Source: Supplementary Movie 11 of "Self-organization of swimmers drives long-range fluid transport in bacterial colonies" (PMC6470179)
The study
The authors grow colonies of flagellated bacteria on agar, in which most cells have become sessile but some remain motile, and use microscopy to ask how the motile cells behave and whether they affect fluid and material in the colony.

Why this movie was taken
To visualise any fluid flow at the scale of a whole colony. A wild-type P. mirabilis BB2000 colony was grown for 24 h on 0.6% LB agar at 30 °C and about 85% humidity; it has not begun swarming. Fluorescent microspheres, 0.1 µm across, were deposited near the colony edge as tracers. Single panel, 4x objective: microsphere fluorescence (white) and dim phase contrast of the colony are recorded together. The large bright area in the upper part is where the microspheres were deposited. The round outline is presumably the colony edge, though no label says so. Individual bacteria are not resolved. The printed clock runs from 0 to 490 s over 50 frames, about 10 s apart. Scale bar 500 µm.

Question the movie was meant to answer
Do the tracers move from where they were deposited, and if so where, in what direction and how fast?

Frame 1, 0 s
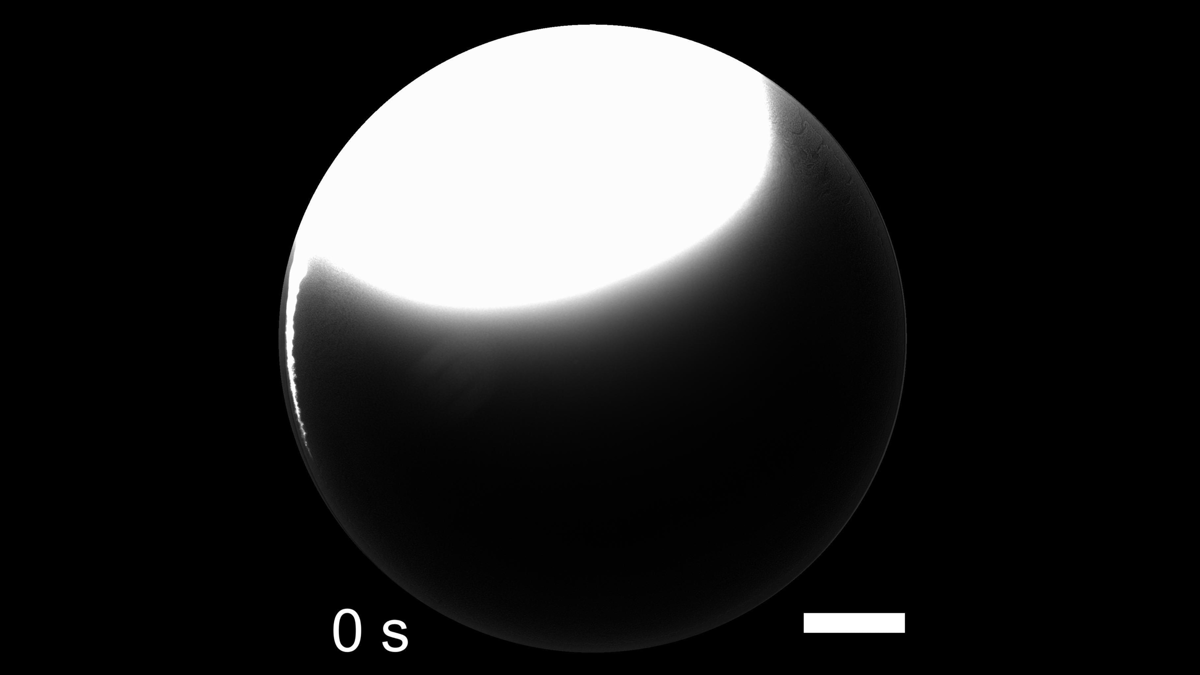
This is a young *P. mirabilis* colony about 3 mm across: densely packed cells, mostly sessile, in a thin film of fluid drawn from soft, humid agar. A minority still turn their flagella, and each turning flagellum pushes on the surrounding liquid. In *E. coli*, rotating helical flagella bend swimming paths clockwise at a solid surface but counterclockwise under a liquid-air surface (PMC5822344). At a colony rim, where agar and air surfaces meet, such handed swimmers could line up along the edge and sum their pushes into a directed current, perhaps with different senses at different depths. The experiment tests whether such a current exists, using 0.1 µm beads that cannot propel themselves. In water, diffusion would carry them only tens of micrometres in 490 s, so millimetre-scale transport needs flow.

Already at clock 0 the beads are unevenly distributed. Besides the deposit, a tapering tongue about 30 µm wide follows the rim, roughly 40-70 µm inside the edge, for about 1 mm counterclockwise from the deposit; no counterpart leaves its other end. That suggests one-way flow confined to the periphery had begun before recording, though spreading of the deposited drop could also have made it. One frame cannot separate these; continued advance of the tip would. Beside the deposit's clockwise end, dark creases already cut the colony surface before any tracer is there.

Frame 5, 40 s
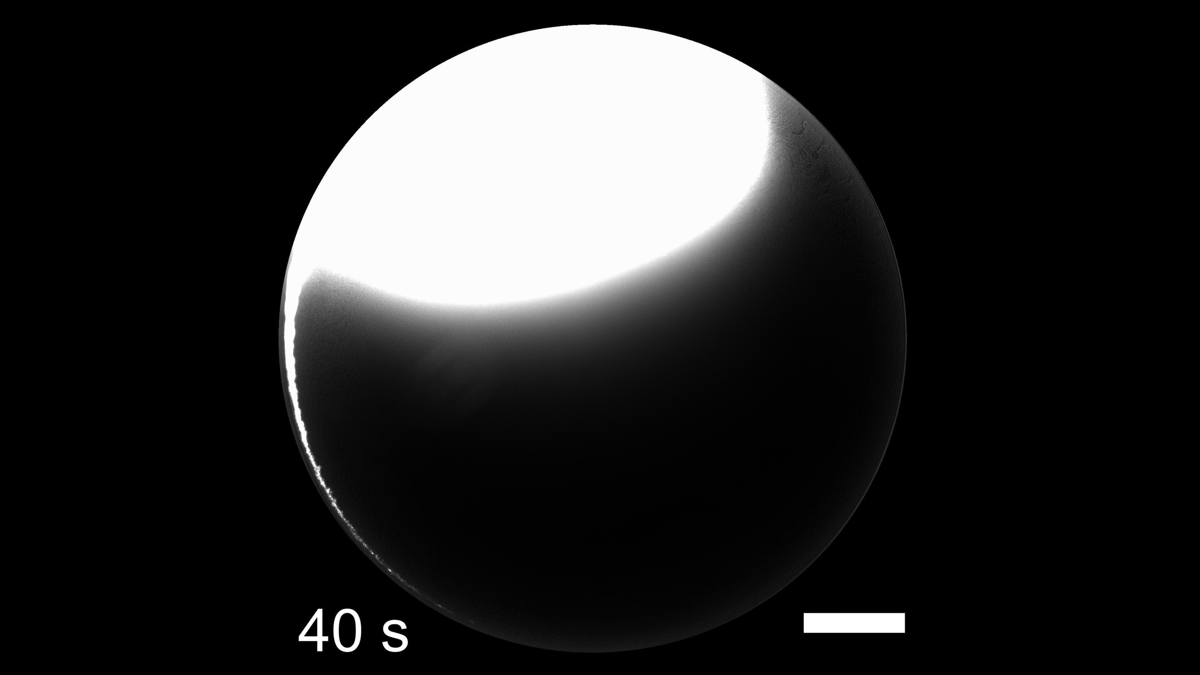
The colony is carrying fluid along its periphery. The bead front advances about 1.2 mm further counterclockwise in 40 s, roughly 30 µm/s, with no obvious slowing. Diffusion would move such beads only about 20 µm in that time, and a drop spreading passively should slow and creep out both ways, whereas no stream leaves the deposit's other end. This settles the earlier doubt in favour of a directed current.

The flow stays in a lane tens of micrometres wide just inside the rim. Behind the faint, sparse front, the lane fills and brightens as beads keep arriving from the deposit. A small spur on its inner side appears by 10 s and then stays put while beads pass it, probably beads caught among sessile cells where flow is weak.

Motile cells in the rim fluid, with flagella turning in a shared sense, probably drive this. The cells are unresolved, so the movie shows the transport but not its motor.

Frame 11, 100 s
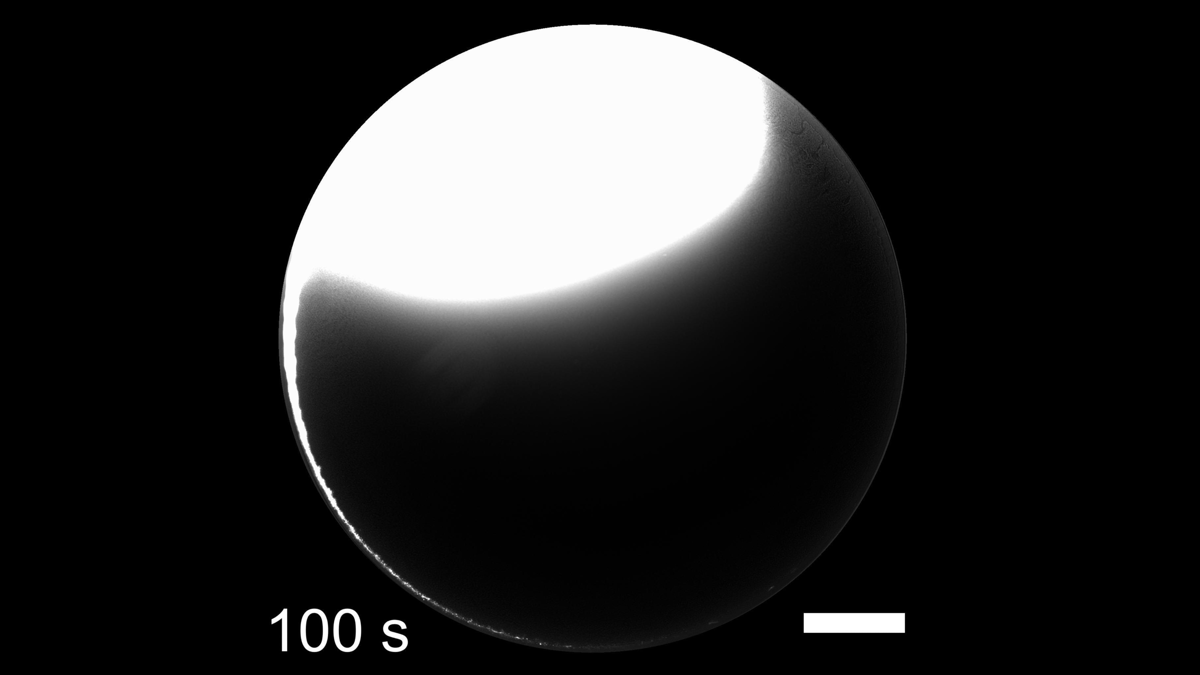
The rim current now carries tracers past the point of the colony opposite the deposit and up the other side. Scattered bead specks, probably small clumps, lead the way after travelling about 1.6 mm in 60 s, or 25-30 µm/s, much the same as before. A tilted plate or general drift would push fluid in one straight direction. This flow bends with the edge and now heads back toward the deposit's other end, so the drive is probably renewed locally all along the rim.

The solidly filled part of the lane lags, lengthening by only about 0.4 mm. Beads in the fastest fluid probably run ahead, while those near the agar or sessile cells move slowly or stick. The spur still has not moved, which fits local trapping.

The colony interior still shows no stream, and no beads leave the deposit clockwise. Its inner edge recedes only slightly, which bead loss or fading fluorescence could explain.

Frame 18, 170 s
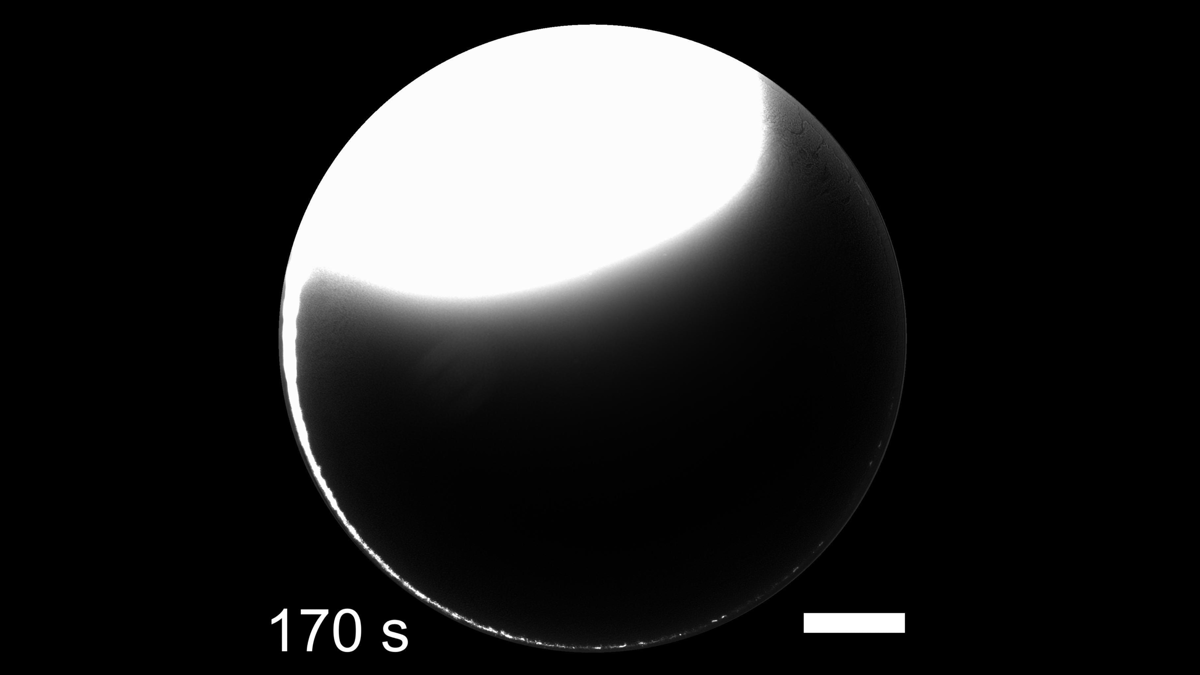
The rim current has nearly closed its loop. The foremost bead specks round the far side and climb the opposite flank, covering about 2.1 mm of rim in 70 s. That is still roughly 30 µm/s, although the specks are faint and sparse and could be confused between frames. They now appear to be less than 1 mm from the deposit's clockwise end.

A push from the deposit alone should weaken with distance. Steady speed this far around strengthens the case for local driving, probably by motile cells along the whole rim whose flagella sum their push in one sense. At this pace, fluid would lap the colony in about five and a half minutes.

Behind the leaders, the lane keeps filling. The dense stretch lengthens only modestly, while the sparse trail opposite the deposit brightens as more beads arrive. The spur persists, and no stream enters the interior, so transport stays confined to the edge.

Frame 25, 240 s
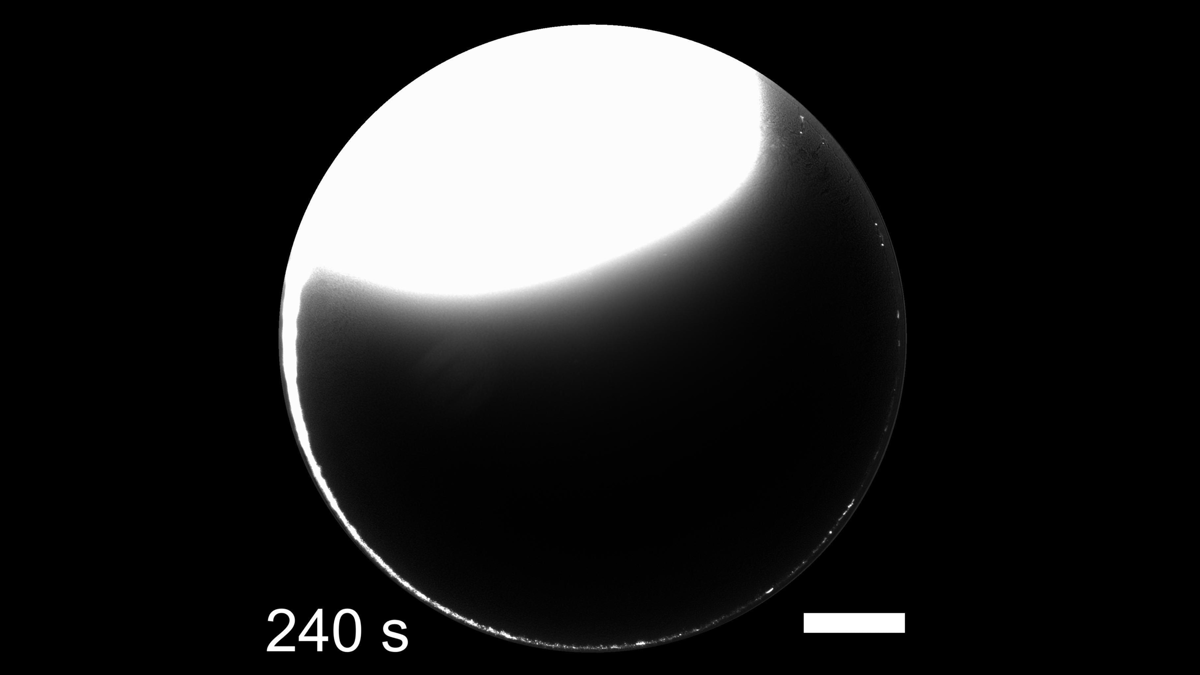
The rim current has now brought tracers all the way round to the deposit's clockwise end, and there it turns into the colony. The first specks arrive by 180 s, about 5.4 mm from the tongue's tip at clock 0, an average of 30 µm/s. On this last flank, tracers move at about 35-40 µm/s, so the drive has not weakened with distance, as expected if motile cells push along the whole edge.

By 190 s the first specks have left the lane along a hooked crease that cut the colony before any tracer came, and lie about 130 µm inside the edge. They then drift inward at only about 3 µm/s, reaching 210-240 µm by 220 s. No speck is seen continuing along the rim past the hook's mouth. The crease is therefore probably a channel that captures the lane; in another *P. mirabilis* colony of this study, beads also left the rim lane along a crack-like conduit (Supplementary Movie 12). Why this colony is creased here is unknown.

The specks could in principle be shed from the deposit, but their arrival along the lane and through the crease argues otherwise. A second crease just upstream has held one speck about 60 µm inside the edge since 220 s. Upstream, the sparse trail grows denser while the central colony still shows no stream.

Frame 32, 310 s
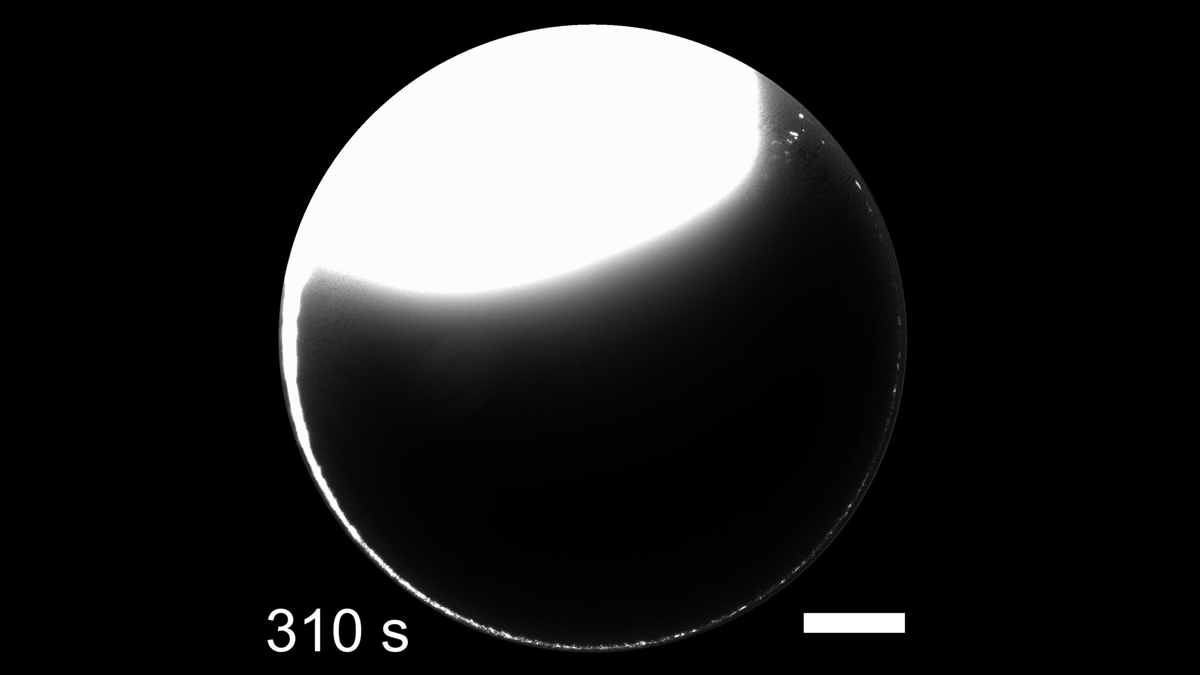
The rim current still runs unbroken and keeps delivering beads to the hooked crease beside the deposit's clockwise end. One distinct clump climbs the last flank by about 1 mm between 280 and 310 s, roughly 35 µm/s, so the drive remains as strong as when the first tracers went round.

The crease both passes and holds beads. Its mouth brightens when a clump arrives, almost empties at 250 s and fills again by 280-300 s, so material is moving through it. Beads collect along the hook, about 90-150 µm inside the edge, while faint specks go further, to roughly 285 µm by 290 s and perhaps 360 µm by 300 s. Fluid therefore continues inward while some beads lodge, probably among sessile cells or against the crease walls. The speck in the second crease has not moved since 220 s and is truly caught. Such repeated arrivals from upstream make shedding from the deposit less likely.

On the far flank, sparse clumps give way to a finer, more continuous trail as slower beads catch up. The central colony still shows no stream, so rim fluid exchanges little with it on this timescale.

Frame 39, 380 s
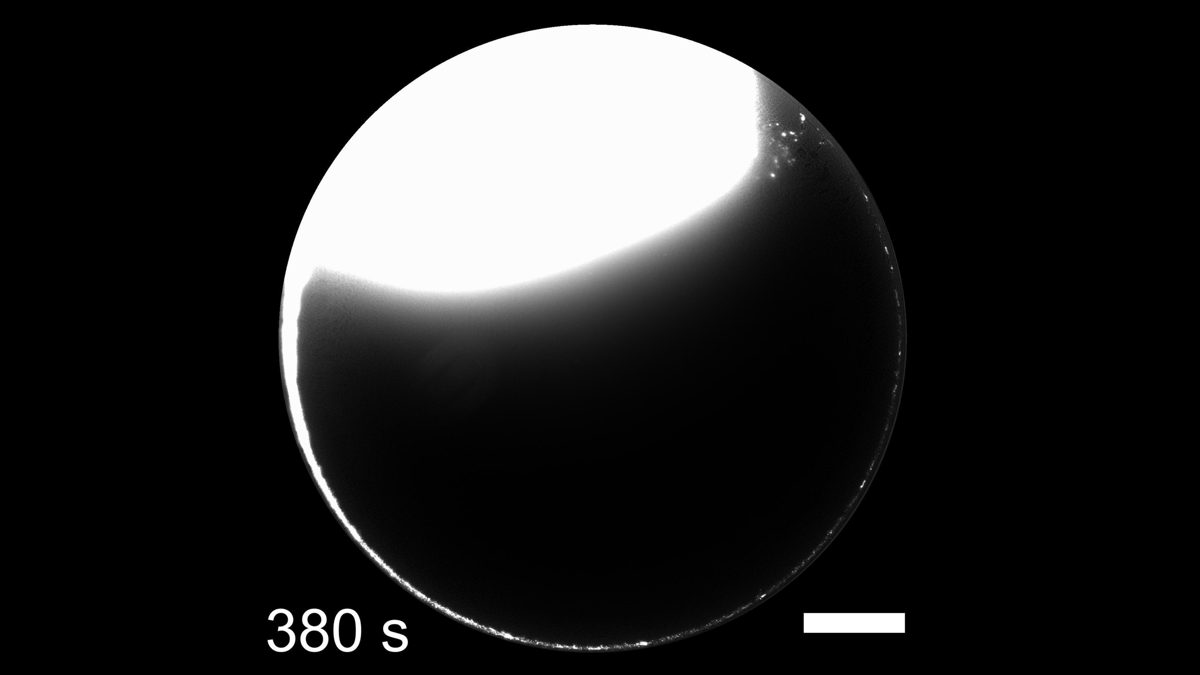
The hooked crease keeps feeding beads inward beside the deposit, in steps rather than as a steady stream. A bright mass moves from the hook at about 150-180 µm inside the edge around 320 s to about 220-250 µm by 330-360 s, and a bright clump then appears at about 340 µm by 370 s and 355 µm at 380 s. If that clump came from the mass, the average is about 3 µm/s, with quicker moves of perhaps 10 µm/s between rests. Even these are slower than the lane, as expected where a narrow stream spreads into a wider region or beads pause among sessile cells. Several specks hold their places meanwhile, including the one caught in the second crease. No speck is seen passing the hook along the rim, but whether any fluid passes under the saturated deposit remains hidden.

Upstream the drive is undiminished: one clump can be followed up the far flank for about 1.5 mm from 330 to 380 s, near 30 µm/s. Away from this inward leak, the central colony shows no stream, so fast transport still belongs to the rim.

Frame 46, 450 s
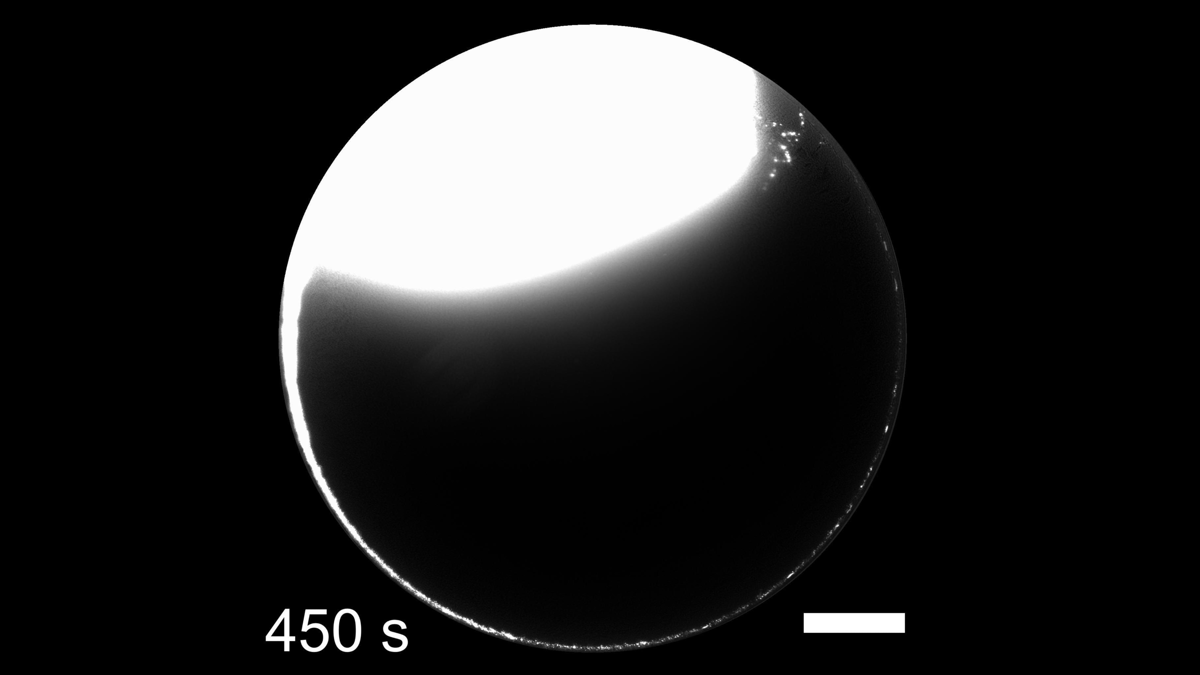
The inward branch beside the deposit now both carries and traps beads. The bright speck that led it at 380 s has stayed put for 70 s, while a fainter one emerges beyond it by 440 s and sits about 70 µm further inward at 450 s, moving near 3 µm/s. Slow fluid thus continues past sites where individual clumps lodge, probably among sessile cells or in the colony's creases. Other specks now reach the deposit's side, so incoming beads fan out after leaving the hooked crease, though what happens beneath the deposit stays hidden.

The rim drive has not tired: one bright clump covers about 0.85 mm of the far flank between 420 and 450 s, roughly 28 µm/s. Beads still arrive as separate clumps rather than a filled lane, so the patch is supplied in pulses.

Beyond this small branch, the central colony still shows no stream. If motile cells power the current, their collective push remains organised mainly along the edge.

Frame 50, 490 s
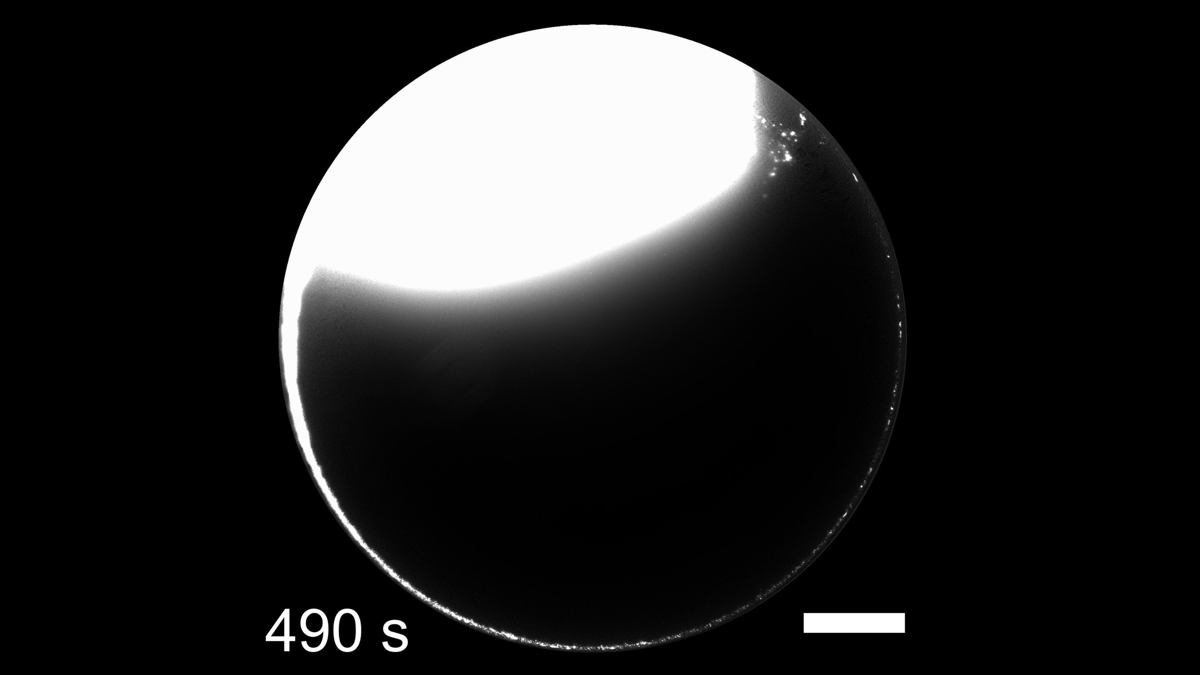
The rim current ends the recording as strong as it began. One bright clump can be followed in every frame up the far flank, covering about 1.3 mm of rim in 40 s. It speeds from about 28 to 32-35 µm/s as it climbs toward the creased patch, so the push is renewed along the way and may be somewhat stronger on this stretch.

At the patch the crease, not the rim, sets the path. The crease's mouth brightens again by 480 s as incoming beads load it, and no speck is seen carrying on along the rim beyond it. Inside, the faint speck leading the inward branch advances only about 40 µm by 460 s, then stays put. Weak flow seems to carry beads from one lodging site to the next, so the average near 3 µm/s may underestimate fluid that keeps moving while beads are stuck.

The tracers thus report a persistent one-way, counterclockwise current near 30 µm/s, confined to the edge apart from this leak. Collective flagellar pushing by motile rim cells is the likely drive, but testing it would need resolved cells or a non-motile mutant.

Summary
In this colony of densely packed, mostly sessile *P. mirabilis*, fluid circulates in a lane tens of micrometres wide inside the rim. The beads leave roughly the outermost 20 µm unfilled. Motile cells, whose flagellar pushes add up along the edge, probably drive it, but individual cells are not resolved.

At 0 s a bead tongue already extended about 1 mm counterclockwise from the deposit. Its front gained about 1.2 mm by 40 s, passed the far side by 100 s and reached the deposit's clockwise end by 180 s. Speed averaged near 30 µm/s around the visible rim, favouring a drive renewed locally. Clumps followed later ran at about 28 µm/s on the lower far flank and 34 µm/s further up, still so at 490 s. The dense lane behind these leaders filled much more slowly.

Beside the deposit, beads left the lane from about 190 s along a hooked crease that was there before they arrived, and none was seen to pass it along the rim. Some lodged while others edged inward at roughly 3 µm/s on average, in steps. The central colony showed no stream.

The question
Yes, the tracers move from the deposit. They travel one way, counterclockwise as imaged, along the colony edge at about 30 µm/s, fast enough to lap the rim in roughly five and a half minutes. A full lap was not seen, because the visible lane turns inward at the crease and the deposit hides the rest. The 0, 40, 100 and 170 s frames show the advance, 180-190 s shows arrival at the deposit's other end and the turn inward, and 450-490 s shows that the flow persists. Diffusion or passive spreading cannot explain millimetres of steady, curved, one-way transport.

The movie answers clearly for direction, path and speed along the visible rim. It answers only partly for the whole colony: saturation hides flow beneath the deposit, unlabelled interior fluid could move unseen, and the motor is not shown.

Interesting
1. The dense lane barely lengthens from 240 to 490 s, although clumps could travel about 7 mm in that time. Many beads may stick to cells or matrix, or ride slower layers. I am fairly sure of the lag but not of its cause. Tracking single beads at several depths, with different bead coatings, would separate these.

2. A crease captures the rim current and delivers its cargo into the colony. The crease predates the beads, and in another colony (Supplementary Movie 12) beads also turned from the rim lane into a crack-like conduit, so such cracks may be a general inward route. Whether the flow inside is driven by cells in the crease or fed by the lane is uncertain. Cutting fine cracks away from the deposit, with sparse tracers and labelled cells, would test this.

3. The flow keeps one handedness, in a lane set back from the very edge. In a *P. mirabilis* suspension drop (Supplementary Movie 7), cells within several micrometres of the edge move clockwise while a band just inside moves counterclockwise, and the outermost cells of a colony also move clockwise (Supplementary Movie 1). The beads may therefore report only the inner of two opposed streams. In *E. coli*, swimming is clockwise at a solid surface and counterclockwise under a liquid-air surface (PMC5822344), which could help set the two senses. Scoring many colonies with a known viewing side and tracers placed at the very edge, alongside mutants with altered flagellar rotation, would test this.

